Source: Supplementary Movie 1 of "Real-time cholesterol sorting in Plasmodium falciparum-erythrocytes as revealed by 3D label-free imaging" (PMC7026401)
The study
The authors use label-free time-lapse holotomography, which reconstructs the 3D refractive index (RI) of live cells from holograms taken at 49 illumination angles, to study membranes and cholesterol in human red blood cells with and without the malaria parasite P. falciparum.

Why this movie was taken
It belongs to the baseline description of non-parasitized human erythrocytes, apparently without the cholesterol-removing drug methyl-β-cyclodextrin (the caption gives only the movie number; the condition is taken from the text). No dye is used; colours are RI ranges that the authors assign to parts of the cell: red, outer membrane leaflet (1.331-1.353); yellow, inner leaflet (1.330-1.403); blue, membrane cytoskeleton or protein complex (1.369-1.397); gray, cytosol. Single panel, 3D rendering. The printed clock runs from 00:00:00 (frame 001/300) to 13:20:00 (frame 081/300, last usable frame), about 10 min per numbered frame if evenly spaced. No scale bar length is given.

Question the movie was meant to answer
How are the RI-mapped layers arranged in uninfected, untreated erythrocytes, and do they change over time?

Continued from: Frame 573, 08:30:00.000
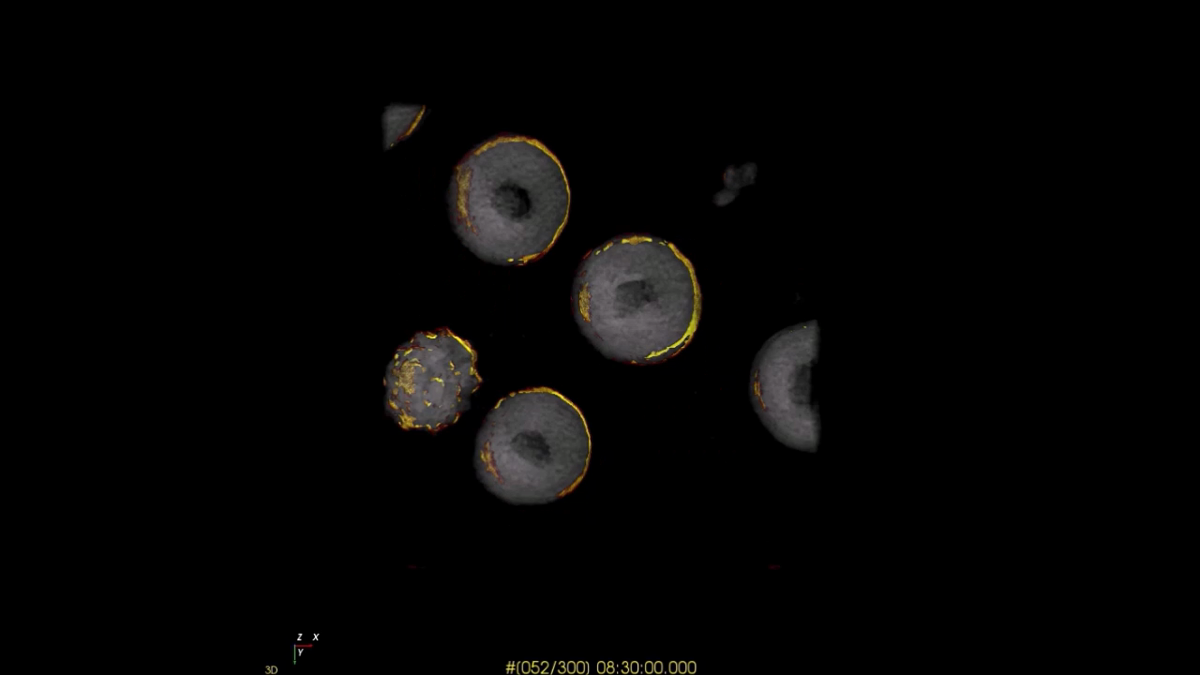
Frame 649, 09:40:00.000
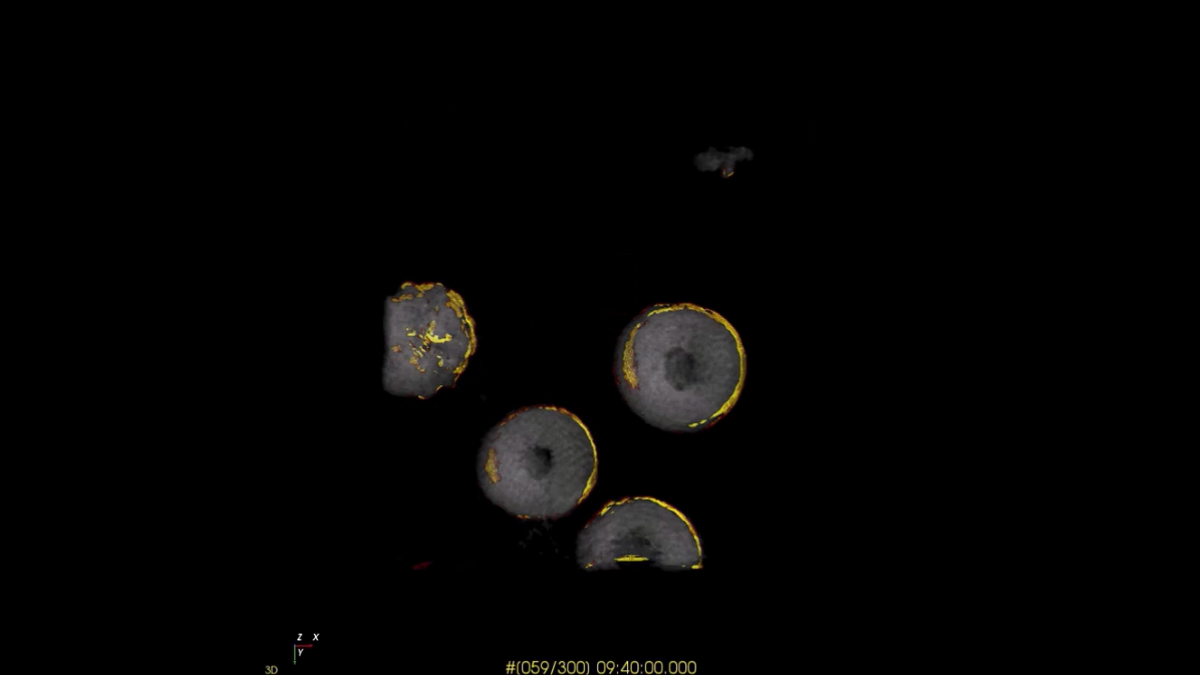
The two resident discocytes still hold their biconcave form after more than nine hours, through further encounters with crenated cells and each other. At 09:00 two echinocytes are in view at once; one abuts the lower resident and is gone by 09:10, leaving it smooth and dimpled. The residents then drift together, coming close at 09:30 without touching. The lower one's dimple is elongated there but compact again by 09:40, once they have moved apart, consistent with elastic recovery or a change in tilt. The right resident's angular dimple is round again, so that was no lasting deformation.

The echinocyte present from 09:30 is broader and blunter than those just before it, nearly as wide as a discocyte, and its interior is less bright than in the compact ones, suggesting a flatter cell. Broad crenated cells of this kind have appeared before, at 02:10 and 06:00. Inner-leaflet-range patches cluster around its centre. It may be an earlier stage of crenation that retains some central depression, though tilt could mimic this; no cell is seen converting.

Faint cytosol-range strands lie near the lower resident at 09:40. Both adjacent cells keep haemoglobin, so reconstruction disturbance seems likelier than leakage.

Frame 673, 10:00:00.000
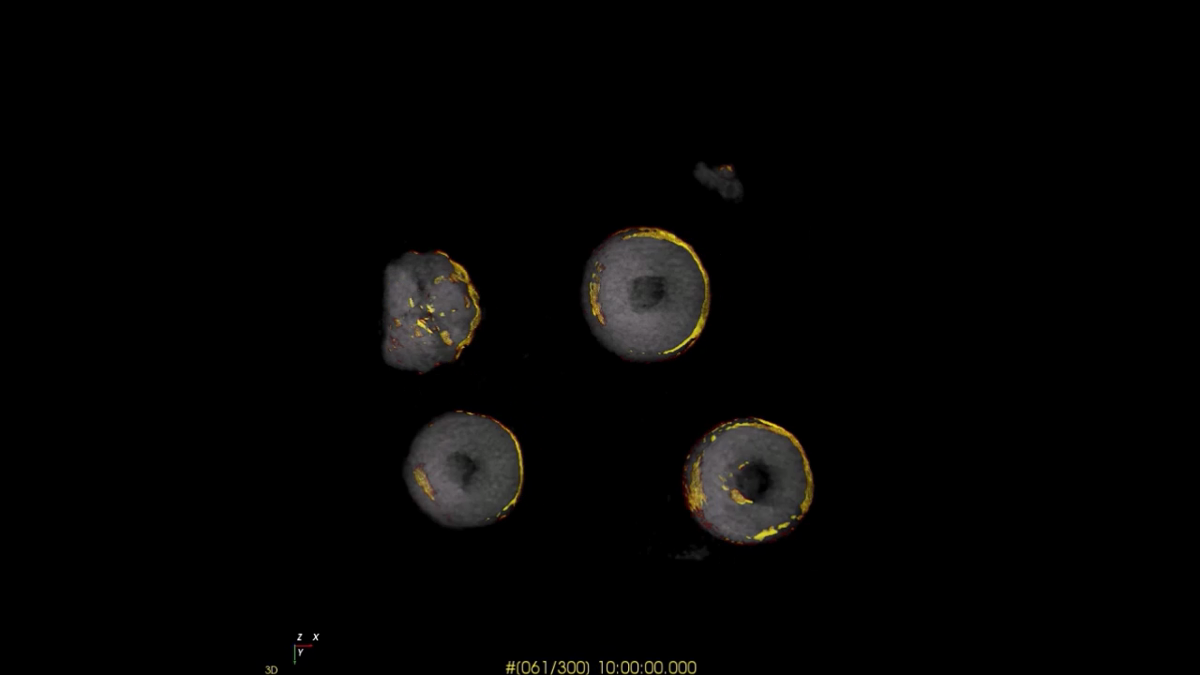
The resident discocytes remain biconcave at ten hours, and their flexible skeletons still allow small, reversible shape changes. The right resident's dimple broadens into an angular shape at 09:50 and is compact, though still squarish, by 10:00, while its cytosol stays haemoglobin-filled; flexing or tilt could do this. The lower resident nears the echinocyte at 09:50, then they part and it stays smooth.

The echinocyte stays scalloped through both time points. At 09:50 its inner-leaflet-range patches surround a darker centre, which modestly supports a retained central depression and thus early crenation.

A whole discocyte, probably the one partly visible before, now carries inner-leaflet-range signal along one side of its deep dimple. The steep membrane slope there probably creates an RI step like that at the rim, rather than a special membrane domain.

Faint cytosol-range material appears beside the echinocyte at 09:50, then below this discocyte at 10:00. Its shifting association with intact cells favours reconstruction disturbance or drifting debris over leakage, though vesicles cannot be excluded.

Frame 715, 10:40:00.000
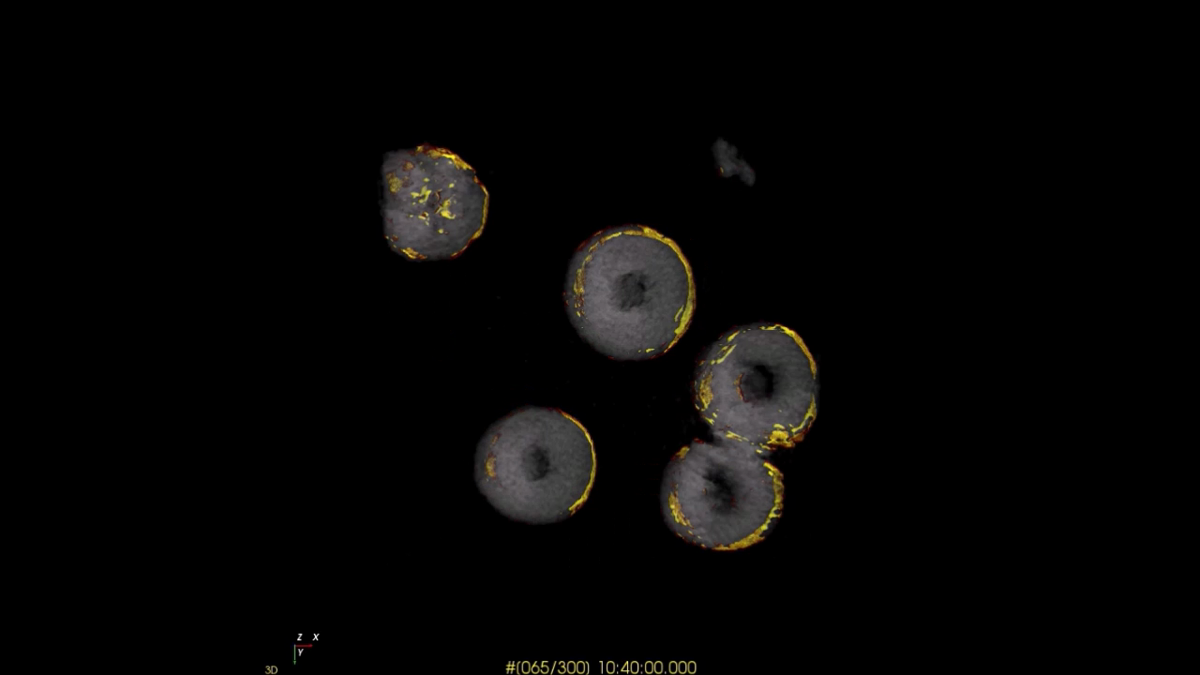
The discocytes pass from one brief contact to another without losing biconcavity, so their attraction stays weaker than the forces moving them and their skeletons recover. At 10:30 the right resident meets a discocyte, the inner-leaflet-range rims break at the junction and cytosol-range signal bridges it. By 10:40 the resident is free with its rim restored, again favouring RI blur over fusion. Two other discocytes now touch with the same broken rim; the upper may be the resident's former partner. The lower one's dimple is irregular, perhaps from contact strain, tilt or blur, but both retain haemoglobin. The lower resident drifts toward this pair, still smooth and dimpled.

The crenated cell, probably the same echinocyte, has moved away and its visible outline is rounder and much less scalloped by 10:40, while inner-leaflet-range knobs cluster around its centre. Echinocytosis is reversible in general, but rotation that brings spicules face-on, or replacement by another cell, could explain this, so recovery is unproven. The knobs leave only a small dark centre, weakening my case for a retained depression.

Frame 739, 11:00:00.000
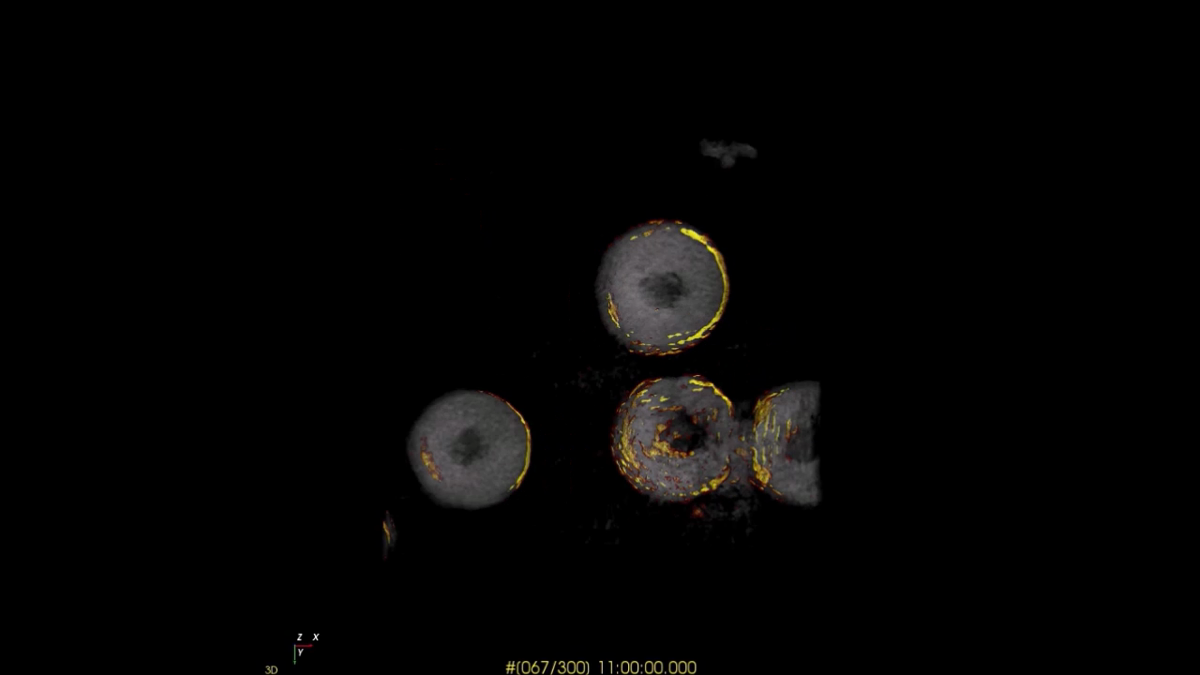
The two resident discocytes remain smooth and biconcave at eleven hours, while the neighbouring pair may be associating for longer than earlier contacts did. The lower pair member, in contact at 10:40, lies just below its partner at 10:50; by 11:00 what are probably the same two cells sit side by side, still bridged by faint cytosol-range signal. A loosely attached pair turning together would explain this, but a change of partners between time points would too.

The whole member of the pair gains inner-leaflet-range signal, first beside its dimple and then as streaks around it and across its face. Crenation might roughen a membrane this way, but the cell keeps its dimple and a largely smooth outline, and the streaks resemble those on its neighbour, so optical disturbance between close cells is more likely than leaflet remodelling. Faint material nearby could be the same effect or debris; both cells stay haemoglobin-filled where visible.

The crenated cell has left view, so its possible recovery remains untested.

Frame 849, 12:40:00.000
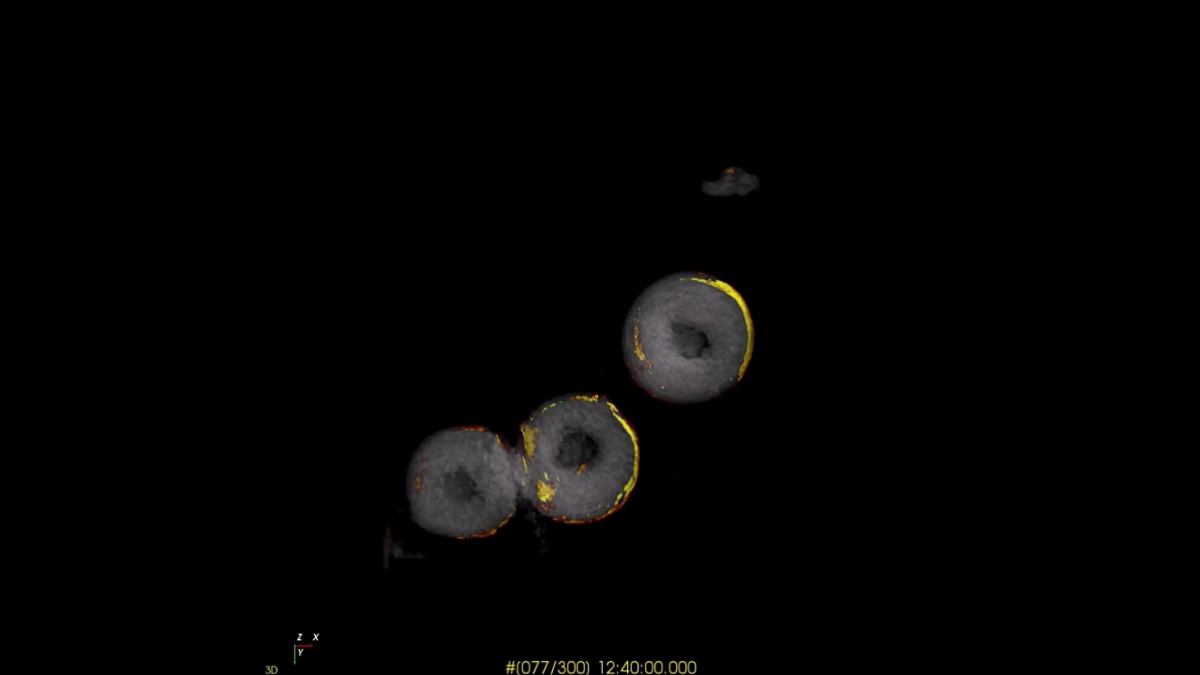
The discocytes keep exchanging partners without losing biconcavity, so their attachments remain weak after more than twelve hours. The possible lasting pair parts by 11:10, when the whole member touches the right resident instead. At 11:20 that cell, still on the right resident, also lies close to the lower resident; by 11:30 it has left the lower one and bridges the right resident and a cell at the volume edge, and by 11:40 this chain has dispersed. This weakens my suggestion of a more durable association.

A discocyte, possibly the same one returning, is joined to the right resident at 12:00 and 12:10. By 12:20 it is clear of it and lies close beside the lower resident, is well apart at 12:30, and joins the lower resident at 12:40. The right resident's rim regains some of its lost edge and both dimples persist, again favouring reversible contact over fusion.

The middle discocyte carries only limited patches at 12:00 and 12:10, yet at 12:20 inner-leaflet-range streaks crowd the side facing the lower resident; they thin at 12:30, when the cells are apart, and patches face the contact at 12:40. This supports neighbour-dependent optical disturbance, although local membrane bending could contribute. The lower resident's facing edge is flattened at 12:20 and 12:40 but rounder at 12:10 and 12:30, probably through reversible elastic yielding or RI overlap. No clearly crenated whole cell is seen.

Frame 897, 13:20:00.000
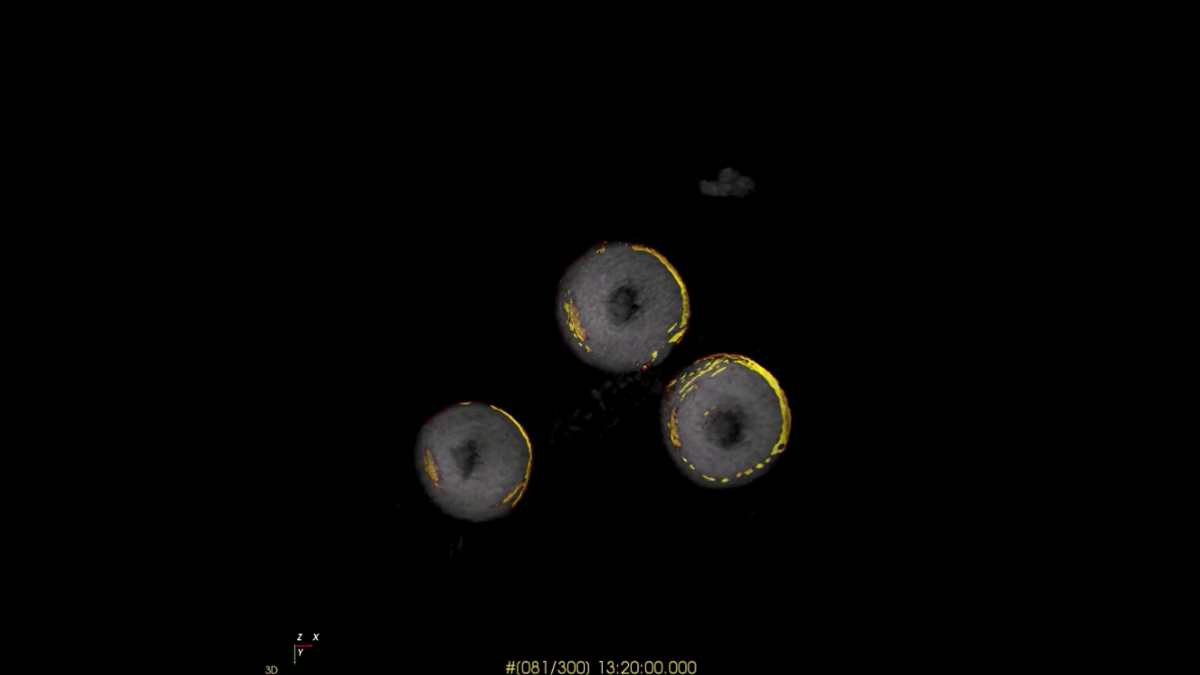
The resident discocytes end the usable record at 13:20 still biconcave and haemoglobin-filled, so their cell-scale shape has lasted more than thirteen hours of reversible contacts. The middle discocyte has separated from the lower resident by 12:50, though still close, and lies between both residents at 13:00. What is probably the same cell rejoins the lower resident at 13:10, with a broken rim and cytosol-range bridging, then is clear of it and beside the right resident by 13:20. The lower resident regains its round edge, and its broadened dimple becomes compact, consistent with elastic recovery, tilt, less RI overlap or its move away from the volume boundary.

The right resident gains inner-leaflet-range patches facing this neighbour at 12:50 and 13:00, loses them when apart at 13:10, and shows smaller ones at 13:20. Faint material in their gap follows the same pattern, favouring optical disturbance over leaflet remodelling or leakage.

The mapped layers, unlike cell shape, have changed. Rim signal that once enclosed the right resident and most of the lower one now covers only about half of each outline, and cytosol-range signal extends beyond the patches on the side away from the bright arc. Because both cells and the nearby fragment lose membrane-range signal, drift in reconstruction or medium RI is more likely than leaflet loss. No cytoskeletal layer is displayed. Crenation's cause and reversibility remain unresolved.

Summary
Human erythrocytes keep haemoglobin inside a bilayer tethered to an elastic spectrin-actin skeleton. In general, excess membrane area and skeletal elasticity produce the biconcave disc, while pumps maintain volume. Here two resident cells, followed with some identity uncertainty across 10-minute gaps, stayed haemoglobin-filled discocytes from 00:00 to 13:20. The lower one began with only a shallow, irregular dimple, which became more distinct mainly between about 03:00 and 08:00. Both wandered over about a cell diameter, while most others drifted through passively, so the residents were probably loosely restrained.

Discocytes met edge to edge and separated repeatedly (04:50-05:40, 08:00-08:30, 10:30-10:40, 11:10-11:40, 12:00-12:20, 13:10-13:20). Rims broke at contacts and partly returned, and dimples recovered, consistent with weak attachment, an elastic skeleton and RI blur rather than fusion. Crenated echinocytes were clear from 01:10 onward, including 05:20, 07:00 and 08:10-10:40, but no discocyte was seen converting. A possible loss of crenation at 10:40 was unproven because the cell left.

Biconcavity persisted, but the mapped rims became less complete and the residents' outlines broader.

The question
Partly. At 00:00 the cytosol lies inside a nearly continuous inner-leaflet-range rim with a thin, patchy outer-leaflet-range fringe; no cytoskeletal layer is displayed at any time, so the movie cannot speak to it. The right resident's rim encloses the whole cell until about 04:30, then covers about 80% of its edge by 06:00 and half to two-thirds by 12:00. The lower one falls from roughly 80-90% to about 60% by 06:00 and about a third by 12:00. By the end the rims are mainly arcs and patches, so the mapped layers do change. Similar sides are affected in different cells, and the nearby fragment also loses membrane-range signal. This favours drift in reconstruction or medium RI over leaflet loss, while haemoglobin retention argues against rupture. The assigned ranges overlap heavily and bilayers are below optical resolution, so the movie cannot establish true leaflet arrangement or stability.

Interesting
First, the residents' cytosol outlines widen by about 6-10% in diameter between 00:00 and 13:20, most of it before 11:00, and the lower cell's dimple deepens. Cells could be flattening or regaining a discoid shape; swelling alone would tend to fill the dimple. But the widening is greatest at the faint edge and much smaller at brighter levels, different visiting discocytes also look larger late on, and the fragment broadens too, so a softening optical edge probably explains most of it. Calibrated volume, surface area and haemoglobin mass, with reference beads, would test it.

Second, echinocytes and discocytes share the medium, and contact causes no visible lasting crenation. The echinocytes range from broad, blunt cells to compact, spiculated ones. Cells may differ in age, ATP or lipid balance. In other work cholesterol loss favours stomatocytes and cholesterol gain echinocytes (PMC6474605), so crenation here is not in itself a sign of cholesterol removal. Coexistence is fairly certain, the cause unknown. Age-fractionated cells tracked continuously, with ATP measurement and albumin rescue, would help; spicules can split within about 20 seconds (PMC10288613), so 10-minute steps are too slow to follow them.

Third, cytosol-range bridges accompany contacts, and faint material often appears between close cells, including at 13:20. Optical disturbance is most likely, but thin membrane tethers or vesicles remain possible. Confidence is moderate. Faster imaging with a membrane dye, haemoglobin-release assays and bead pairs at matched spacing would distinguish these.

